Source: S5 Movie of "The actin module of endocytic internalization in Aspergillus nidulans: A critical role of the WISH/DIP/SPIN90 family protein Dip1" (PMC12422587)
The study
The authors tag F-actin reporters and endocytic proteins with fluorescent proteins, film them in living hyphae (the tubular cells of the fungus), and test what individual endocytic and actin-regulating proteins do.

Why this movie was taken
It is part of the basic description of actin patches, the cortical sites of endocytosis, and of whether the reporter can be filmed fast for minutes. One panel shows a hypha, its tip at the left at the start; no mutation or drug is mentioned, so it is presumably otherwise wild type. Green is Lifeact-GFP, a small peptide that binds F-actin, expressed from the tunable inuA promoter. It is an x,y,t series, not a z-stack, apparently widefield, taken at 5 frames per second for about 2 min. The printed clock reads as min:sec.msec (the caption says sec:msec). No scale bar is visible.

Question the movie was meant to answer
Where is F-actin in the hypha, how do individual actin patches behave over time, and what does the hypha do during this imaging?

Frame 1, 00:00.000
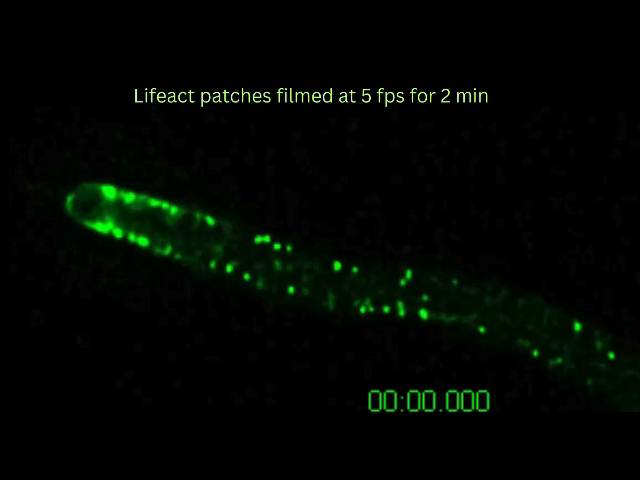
The hypha grows only at its tip, where exocytosis delivers membrane and wall-building enzymes to the apical dome. Work in *A. nidulans* and other filamentous fungi shows that endocytosis just behind the dome retrieves membrane and cargo for recycling to the apex, which keeps growth polarized. Each endocytic site recruits Arp2/3, which nucleates branched F-actin; that actin helps pull the membrane inward against turgor, then disassembles, typically within tens of seconds. Lifeact-GFP reports this actin rather than the membrane or cargo, and filming at 5 frames per second should resolve the rise and fall of single patches while testing whether the cell keeps growing.

The hypha is already strongly polarized: large, partly merged F-actin patches line both flanks behind the dome, an optical cut through what is probably the subapical endocytic collar. Further back, patches are smaller and more scattered, so endocytic actin is concentrated near the tip but not confined to it. The extreme apex carries a separate, thin F-actin crescent, with weaker signal on the dome's shoulders; it may be actin serving exocytosis, though one frame cannot show that. A faint strand along the distal cortex may be an actin cable. Growth and patch turnover cannot yet be judged.

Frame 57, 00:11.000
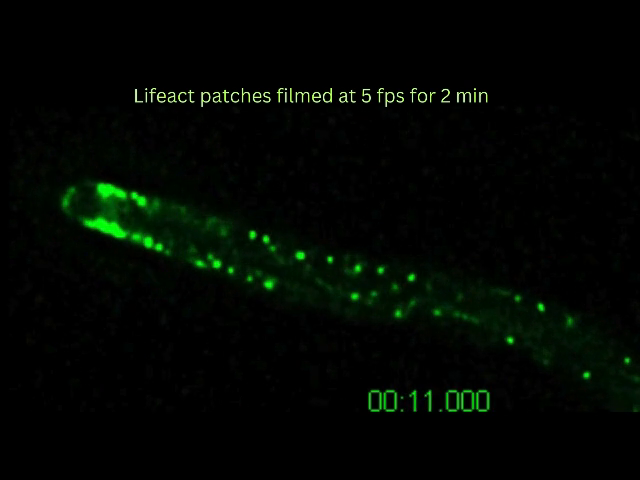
Endocytic actin is turning over within seconds, while the collar behind the dome persists as a population. On one flank, just behind the collar, a single patch stays almost fixed at the cortex for about 7 s, then dims and is nearly gone by 9 s; elsewhere in the shank most bright patches no longer match the starting pattern. This fits local assembly and disassembly at individual sites, though patches moving out of focus must account for some losses.

The collar also becomes denser toward the tip: its leading patches merge on both flanks, while the trailing row on one flank thins out. Probably new sites are initiating mainly near the front as older ones finish.

The apex edges forward slightly, and the collar front keeps pace, while the distal strand barely shifts. That favours slow tip growth over stage drift, but the displacement is still small. The apical crescent persists while breaking into changing spots, so its actin is dynamic too. The strand's persistence, unlike nearby patches, strengthens the cable interpretation.

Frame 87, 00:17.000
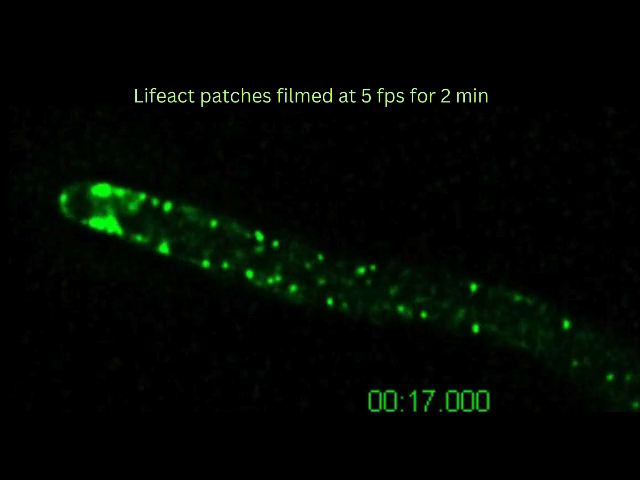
Individual endocytic sites are now clearly running out of phase beneath a stable collar. On one flank behind it, a patch bright at 11 s fades in place by 16–17 s, while its fainter rear neighbour brightens at an almost fixed position by about 15 s and is still bright at 17 s. Because the two lie side by side, bleaching or a general focus shift explains this poorly; separate cycles of actin assembly and disassembly fit better. Further back, two cortical patches close on each other and are one spot by 13 s, which may be fusion or mere overlap.

Patches also appear behind the collar on the opposite flank, weakening my idea that initiation is mainly at the front. Hazy signal between the flanks probably comes from out-of-focus parts of an encircling collar.

The apical crescent narrows to a dominant spot. The tip keeps edging forward, by roughly a fifteenth of the hyphal width since 11 s and about twice that since the start, so slow growth appears to continue. The distal strand is lost after about 13 s, so its persistence no longer supports a cable.

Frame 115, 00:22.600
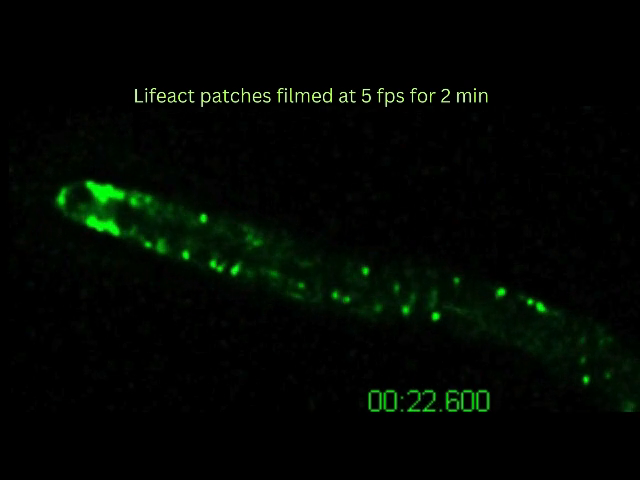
The cortex behind the collar is swapping one set of endocytic sites for another. On one flank, a row of three discrete patches just behind the collar holds until about 19 s, then fades almost together, leaving only dim clustered actin. On the opposite flank, a site with barely any signal at 18 s assembles from about 19 s and stays bright and nearly fixed through 22.6 s. Opposite changes at the same time point to local Arp2/3-type assembly and disassembly rather than bleaching. Further back, a long-held patch turns diffuse by about 19–20 s and seems to shift slightly inward. That could be actin leaving the cortex with a vesicle, but a dim neighbour blurs the reading.

The collar itself is a composite: one side briefly splits in two near 21.6 s and is continuous again a second later, while the other extends toward the apical shoulder.

Actin at the apex spreads back into a crescent, so its earlier narrowing was transient. The apex edges forward again, by about a twentieth of the hyphal width, bringing its total advance to about a fifth of that width.

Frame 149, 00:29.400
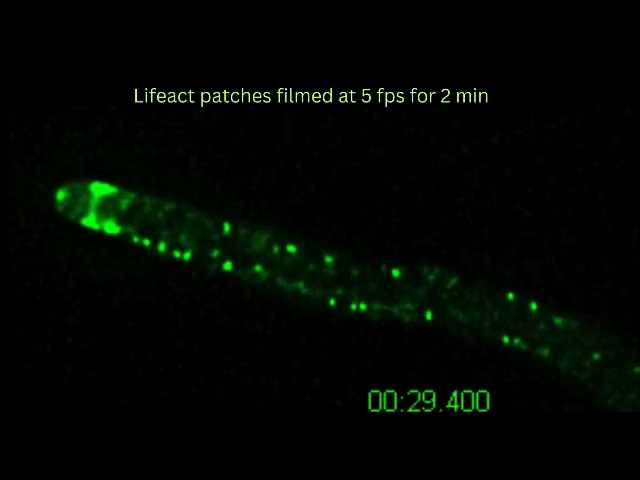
The collar is showing its circumference. Haze between its flanks strengthens from about 26 s, and by 29.4 s a bright band joins them, supporting the earlier idea of an encircling ring of endocytic sites. Actin was probably assembling at sites on the upper or lower face of the hypha, though a small focus shift could also have revealed them. The forwardmost collar actin on one flank, near the apical shoulder, is lost after about 27 s, so the ring's front edge is being remodelled too.

Behind it, one patch weakens in place from about 25 s and is gone by 29.4 s, while a neighbour a little further back brightens at 27–28 s. On the opposite flank several sites hold position for the full 7 s, and new ones appear between and ahead of them, consistent with independent initiation.

A thin longitudinal strand is visible mid-shank, which partly revives the cable interpretation. The apical crescent condenses into a spot again. The tip's step forward in this interval is small, but its total advance now exceeds a fifth of the hyphal width while shank patches hold their positions.

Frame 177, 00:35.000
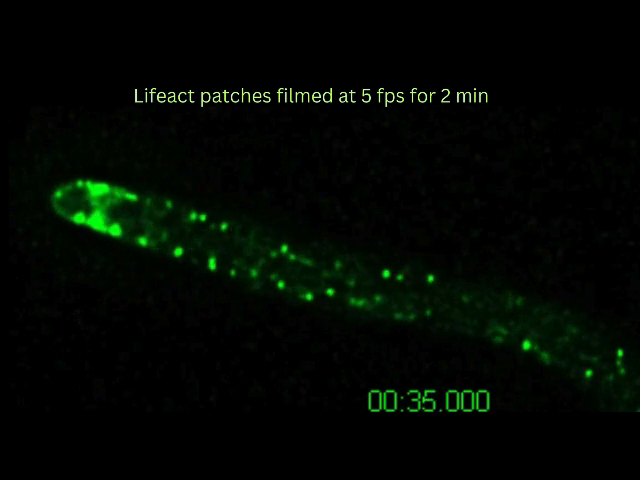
The endocytic collar is rebuilding its front edge. On the flank carrying the long row of patches, actin stretches forward from the collar at about 32 s and resolves into a separate leading patch by 34 s; small sites also appear on the opposite shoulder, making up for the forward actin lost earlier. The tip gains only about a twentieth of the hyphal width while a shank patch stays fixed, but its small steps now add up to about a quarter of that width. That is the best sign yet of growth, with the collar probably renewing itself to keep pace.

The row behind the collar thins from five sites to two: the front pair becomes one patch, the next fades in place, and the rearmost seems to shift inward at 32 s and is gone a second later. That fits actin riding on an internalized vesicle, though the identity is uncertain. Across from it, new sites assemble.

The apical spot spreads into a rim and dims, so apical actin alternates between states. The cross-band lasts several seconds before becoming patchier. The mid-shank strand breaks up after about 32–33 s, while another begins extending away from the tip on the opposite side of the shank at 34–35 s.

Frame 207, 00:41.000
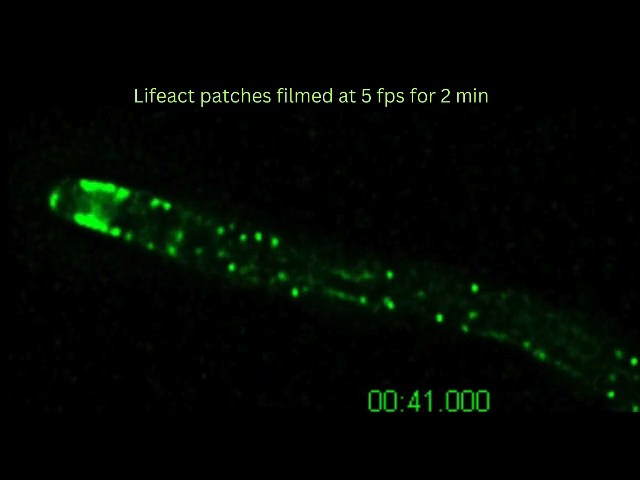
Some F-actin is now moving along the hypha rather than turning over in place. Two thin, roughly parallel strands, each a little under one hyphal width long, run lengthwise through the mid-shank from about 36 s. One slides away from the tip: both of its ends are further back at 41 s than at 37 s, a shift of about half a hyphal width. The other stays near its place. Neighbouring patches do not share the movement, so stage drift cannot explain it. The sliding strand resembles the F-actin 'worms' that travel away from the tip in the same study's other Lifeact movies; formin-made bundles are a likely source, but Lifeact cannot identify the nucleator or what moves the strand. Further back, a strand follows the cortex intermittently.

Endocytic actin meanwhile may be leaving the cortex. Behind the collar, one patch stretches into an inward-pointing streak at about 38 s and is largely gone at 39 s; a neighbour closer to the tip stays put until about 39 s, then dims as diffuse signal spreads inward, as expected if actin accompanies a new vesicle. On the opposite flank a site assembles from 38 s beside an established patch. A brief hollow ring at 37 s could be an actin-coated organelle, but an out-of-focus patch is likelier.

The collar's front patches merge into compact flanking bands, and the apical rim re-forms a bright crescent at 41 s. The tip gains nearly a tenth of the hyphal width, about a third in total.

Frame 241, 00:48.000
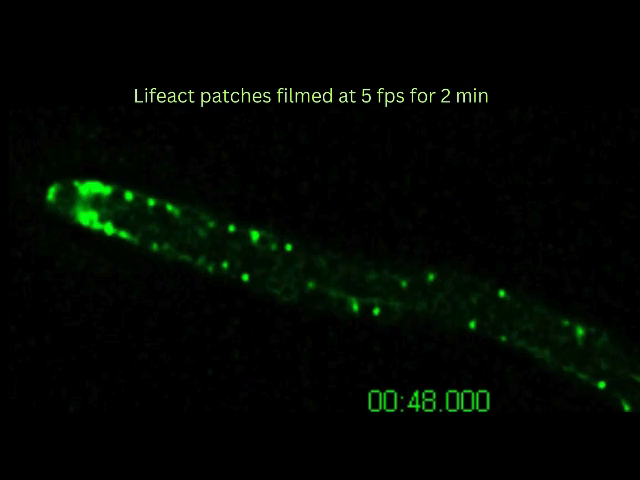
Endocytic sites behind the collar are renewing, and a few can be followed through a large part of their cycle. On one flank, the pair present at 41 s breaks up by 43–44 s and gives way to three spaced sites. The foremost was the collar's rear end and stays nearly fixed for 7 s as the collar separates from it, probably because growth is carrying the collar forward. The next assembles from about 44 s. On the opposite flank, two sites hold position until about 46 s, then fade in place by 48 s. Actin just inside one of them first nears it, then vanishes by 43 s while the site remains, so inward-looking streaks need not mean vesicle departure.

The collar's cross-band persists, but one flank's compact band breaks into beads that trail backward.

The sliding mid-shank strand shortens from its tip-facing end as it continues away from the tip, and is gone by about 45 s. The other strand lengthens instead, from a little under one hyphal width to about two by 44 s, then thins and breaks up by 48 s. Growth in length at a nearly fixed place strengthens the cable reading for that one. The apical crescent drifts toward one shoulder, possibly a slight reorientation of exocytosis. The tip gains about a twentieth of the hyphal width, about two-fifths in total.

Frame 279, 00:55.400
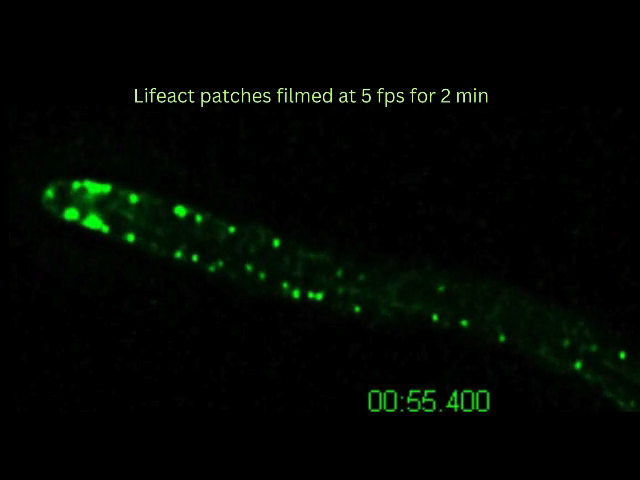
The collar is extending its front toward the growing apex. Both flanks push actin forward from about 52 s. By 54–55 s one leading piece separates as a large patch near the apical shoulder and the other as a smaller spot, while the cross-band weakens. The tip advances by roughly a fifteenth of the hyphal width, nearly half a width since the start, and draws away from two nearly fixed sites behind the collar, which supports growth with new endocytic sites added ahead of old ones.

One of those sites is the collar's former rear end, now bright for about 14 s; it may be one long-lived patch or repeated assembly at one spot. Its neighbour fades by 52 s, and the next patch back elongates, then compacts into one larger patch, perhaps handing over to an adjacent site. In the shank, three sites assemble close together by 53 s and hold, while a nearby patch turns diffuse and shifts inward, through internalization or loss of focus.

The remaining mid-shank strand persists as a faint, broken line until about 54 s, its tip-facing end retreating away from the tip, so it lasted some 17 s in all. A faint apical rim now reaches both shoulders, weakening the reorientation idea.

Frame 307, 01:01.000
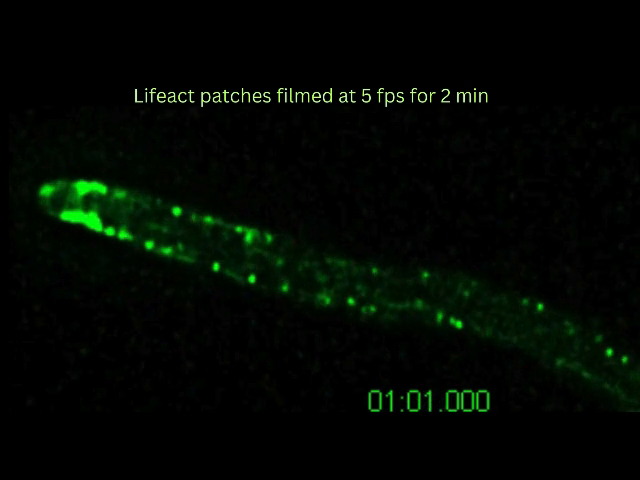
The endocytic sites just behind the collar are finishing one cycle and starting another, flank by flank. The collar's former rear end, bright since about 41 s, shrinks from 56 s and spreads into diffuse signal by 59 s. That is a long lifetime, unless successive assemblies overlapped there. The large patch behind it stretches slightly inward at 58 s, then persists as a smaller spot at 61 s, so partial disassembly or the loss of one of two overlapping sites fits better than vesicle departure. On the opposite flank, sites assemble from about 56 s behind a long-held patch and by 59–60 s ahead of it, filling the gap to the collar. Initiation is therefore not confined to the front.

The separate leading patches rejoin the collar, making its flanks compact again. The cross-band strengthens at 56 s, then thins by 61 s. Further back, the shank trio breaks up after 57 s.

Apical actin brightens into a compact cap. The tip moves forward by nearly a tenth of the hyphal width, but nearby shank patches shift similarly, so this interval alone adds little evidence for growth. Since the start, though, the tip has gained about half a hyphal width, while patches far back show no comparable net shift.

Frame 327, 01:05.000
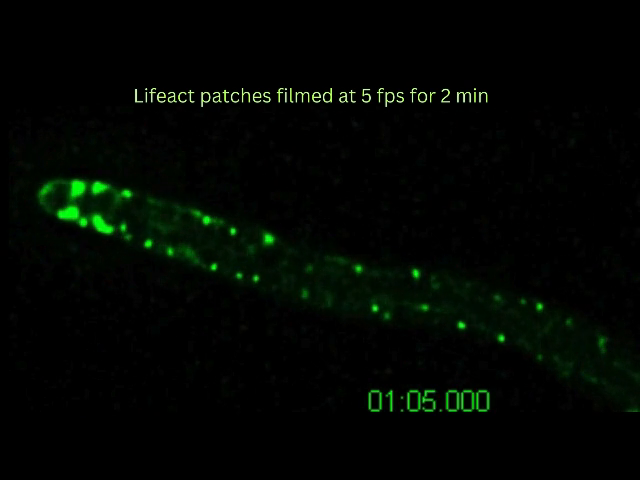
The collar is resolving into separate groups of endocytic sites. Both flanks are nearly continuous at 61 s, yet by 63 s each has a gap, leaving a front and a rear cluster that persist to 65 s. Probably sites in the middle disassembled while those on either side kept their actin; the paired gaps could reflect linked timing around the ring or simple coincidence. The cross-band largely clears too, through disassembly or a focus shift.

Behind the collar, a bright patch fades in place by about 63 s, as a site nearer the collar on the same flank assembles and stays bright. On the opposite flank, one patch joins the rear cluster; the next leans inward at 64.4 s and breaks into two dim spots, compatible with internalization or disassembly. Further back, fading patches give way to an inward-curving streak, whose identity is unclear, beside a patch that holds throughout.

The apical cap spreads back into a thin crescent, without measurable tip advance.

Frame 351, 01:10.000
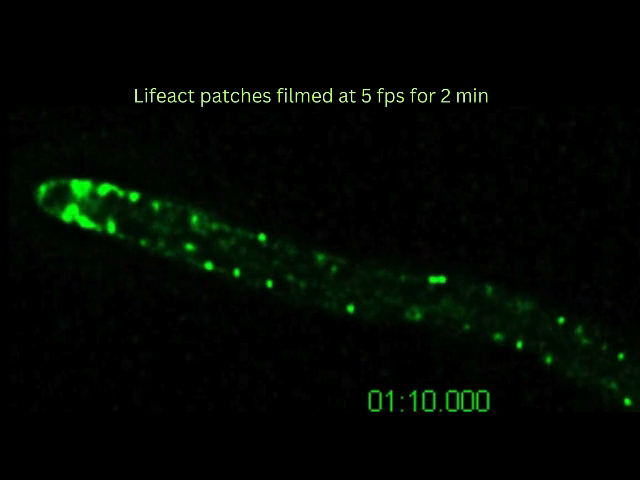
The endocytic collar keeps reorganizing, now differently on its two flanks. One flank fills its gap by about 67–68 s and its rear cluster shrinks to a small patch, while the other stays divided and gains actin at its back: a trailing patch elongates, then by 70 s resolves into a tail on the collar and a separate site. This weakens the idea of linked timing around the ring. Actin bridges the front clusters at 66–67 s, then loosens into haze, so the cross-band can return quickly.

In the mid-shank, two sites assemble beside an older patch from about 66 s and outlast it when it disappears between 69 and 70 s, another sign of independent cycles. Nearer the collar, two adjacent patches merge, then dim. The inward-curving streak condenses into a spot just inside the cortex by 69 s. It was therefore probably patch actin rather than a cable, either internalized or on the hypha's upper or lower face.

The apical crescent becomes uneven again. The tip steps forward by about a twentieth of the hyphal width after its pause, so growth has resumed.

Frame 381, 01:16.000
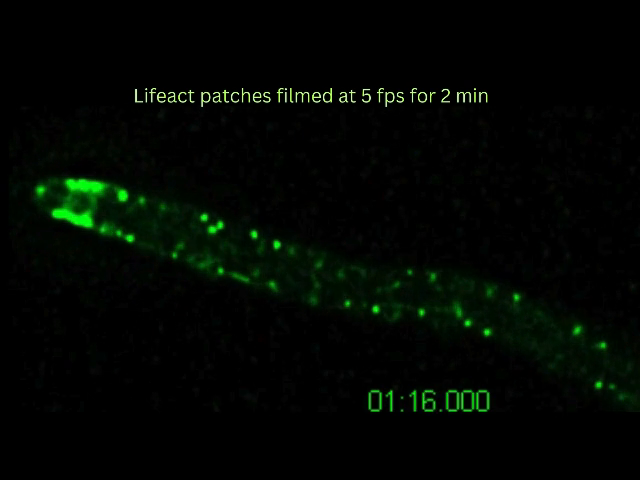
The endocytic collar closes into its most continuous ring in some time. The divided flank fills its gap by 72–73 s, while the other flank extends forward; both then form compact bands to 76 s. Actin between them strengthens from 71 s, fills the gap at 73–75 s, then hollows out, probably as sites on the upper or lower face assemble and disassemble, though focus could contribute.

On the flank that extends forward, small sites appear one behind another after the collar from 71 to 73 s. By 76 s the foremost has turned diffuse while the rearmost is bright, so initiation can also proceed backward.

In the shank, a close pair becomes one spot at 71 s and is gone by 75 s. Elsewhere, a cortical patch draws out from about 71 s into a thin strand close to one hyphal width long. Its far end extends away from the tip until 75 s, then its tip-facing end follows, so the strand as a whole moves away from the tip along the cortex. This resembles the strand that slid away earlier, and a patch may be where it began.

The apical crescent condenses into one spot. The tip's step is small, but its total advance is now about three-fifths of a hyphal width.

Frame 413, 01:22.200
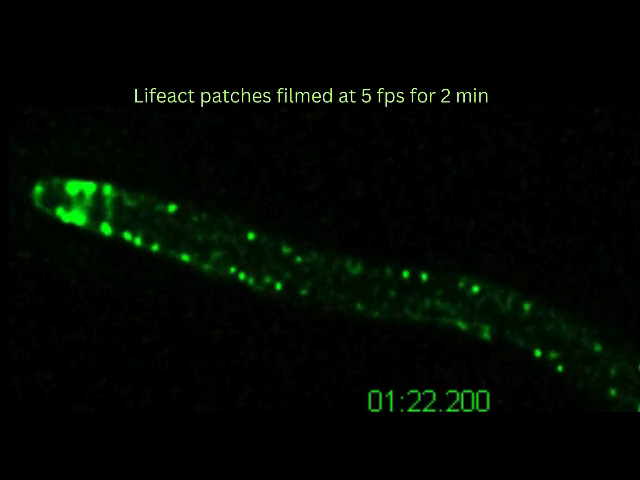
The hypha is building a second transverse actin band behind the endocytic collar. A thin strand appears between the flanks at about 79 s and by 81–82 s links a bright patch on each side. It probably runs around the upper or lower face, either as aligned endocytic sites or as a filament bundle. A septation ring is conceivable, but this position so near the tip makes it unlikely, and persistence would be the test.

On one flank the band ends where a site had turned diffuse by 76 s. Actin re-accumulates there from about 77–78 s and holds, so that dimming was not the end of activity, and long apparent lifetimes can include repeated assembly. On the opposite flank, a collar tail retracts into a discrete patch. Just behind the band, a short lengthwise streak present from about 77–78 s resolves into beads by 81–82 s; it may have been a filament bundle that gave way to patches, or clustered sites throughout.

The shank trio dims from 78 s and is gone by 81 s. The apical spot spreads back into a crescent, and the tip gains about a twentieth of the hyphal width, about two-thirds in total, so growth continues.

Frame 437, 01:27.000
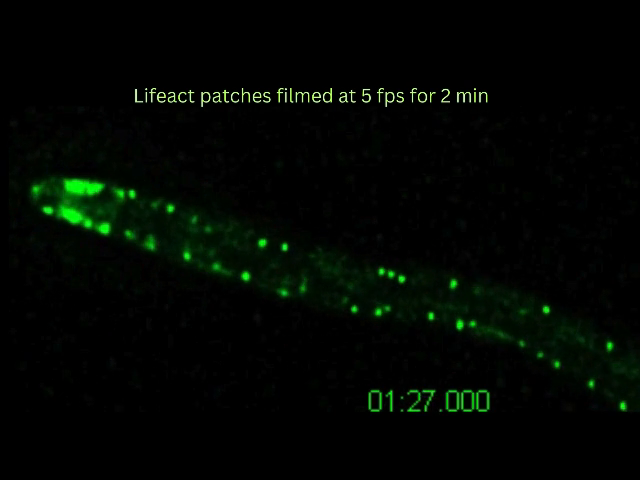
The second transverse band behind the collar proves short-lived: it weakens from about 84 s and is only haze by 85–87 s, roughly 6–8 s after it appeared. That argues against a septation ring and fits transient sites or filaments on the upper or lower face, though focus may contribute. Its two ends uncouple: one anchoring patch persists, while the other dims as a small neighbouring site assembles behind it by 85 s.

Endocytosis is also starting ahead of the collar. A faint site near one apical shoulder brightens by about 85 s and then stays nearly fixed, while the same flank's collar extends beads backward. The opposite flank splits in two at 83–84 s, then rejoins by 86–87 s.

Further back, a patch broadens inward at 86 s without detaching, so internalization is unproven. In the mid-shank, one elongated spot resolves into two, then three sites by 87 s, suggesting clustered initiation. The apical crescent condenses toward a spot again, without measurable tip advance.

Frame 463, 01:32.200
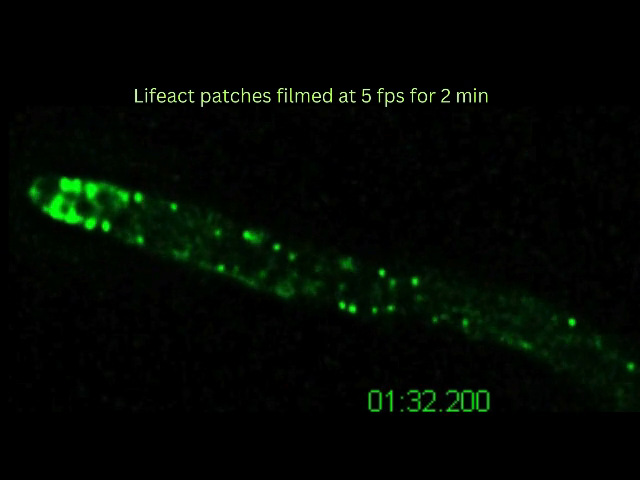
The endocytic collar is gaining sites at its front on one flank. The isolated site near the apical shoulder is joined by a second between it and the collar at about 1:29; both enlarge by 1:30 and by 1:31–1:32 merge with the collar. So initiation ahead of the collar can become part of it, which would help it keep pace with growth. Behind it, two patches hold almost fixed and the fainter one strengthens. The opposite collar band stays continuous until 1:31, then splits.

From about 1:30, hazy actin arches between the flanks around dark gaps. This is probably actin on the upper or lower face, or cytoplasm around organelles.

In the shank, a site beside an earlier patch assembles by 1:29, peaks over 1:30–1:31 and turns diffuse by 1:32, a plausible short cycle. On the opposite flank, a thin strand joins two patches at 1:28–1:30, so filaments can link neighbouring sites. Further back, many patches give way to haze and fine texture together, so a focus shift probably explains more of those losses than disassembly does.

The apical spot spreads into a crescent again. The tip gains about a twentieth of the hyphal width, about three-quarters in total.

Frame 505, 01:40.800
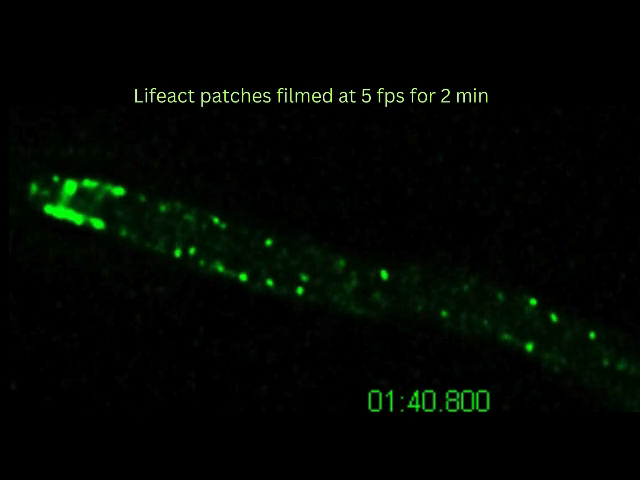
The two flanks of the endocytic collar are remodelling in opposite directions. On one, actin extends forward toward the apical shoulder from about 1:36 and becomes a compact band by 1:41. On the other, the front loses actin after 1:35 and recedes, then a small separate site appears ahead of it by 1:41. New sites probably initiate unevenly around the ring, so its front edge tilts without the collar as a whole shifting much.

Between the flanks, a second crosswise strand behind the front bridge is present from about 1:34–1:35, outlines a dark gap until 1:39, then fades by 1:41 while the front bridge persists. Behind the collar, rows of small sites on both flanks dim, although one elongated patch endures from 1:35 and is absorbed into a collar chain.

In the mid-shank, a curved strand about half a hyphal width long runs inward from a patch between about 1:33 and 1:38, then is lost while the patch stays, another filament associated with a patch. Two neighbouring sites assemble by 1:38 and hold; the distal cortical strand breaks into spots, weakening a cable reading there. Discrete patches replacing haze support the earlier focus-shift explanation.

Apical actin dims to small spots. The tip advances by only about a hundredth of the hyphal width in 8 s, clearly slower than its earlier pace.

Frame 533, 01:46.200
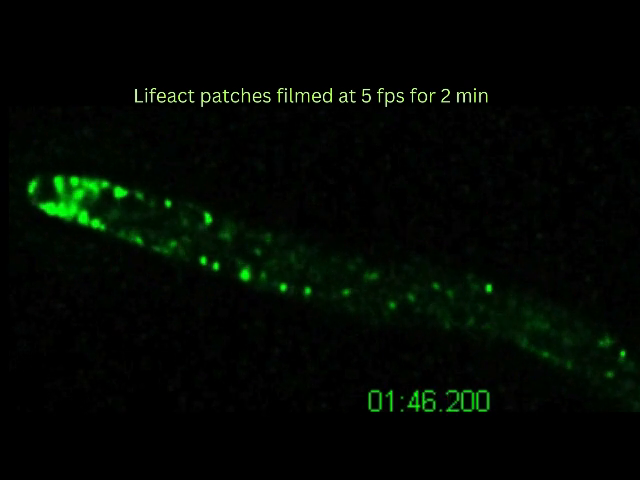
The collar restores the flank that had receded: its small forward site grows from about 1:43, then lengthens into a large front patch by 1:46, so the earlier tilt was transient. This again fits initiation ahead of existing sites followed by incorporation. The front bridge loosens at 1:42–1:43, then returns as a thicker, branching mesh, probably patches on the upper or lower face, though focus could contribute. The opposite flank's isolated rear patch rejoins by 1:45, before that end becomes beaded.

Behind the collar, one site assembles by 1:44.6 and stays fixed, while a neighbouring pair gives way to a single site slightly nearer the tip. Across from them, a patch disappears into wispy actin; the spot just inside it had a faint predecessor, so inward movement is not established.

Mid-shank, a patch gains two neighbours by 1:44.6, then all dim, consistent with clustered initiation. The distal cortical strand re-forms at 1:43–1:45, reviving the cable possibility. Apical spots become a bright crescent, and the tip still advances only slightly, at a small fraction of its first-minute pace.

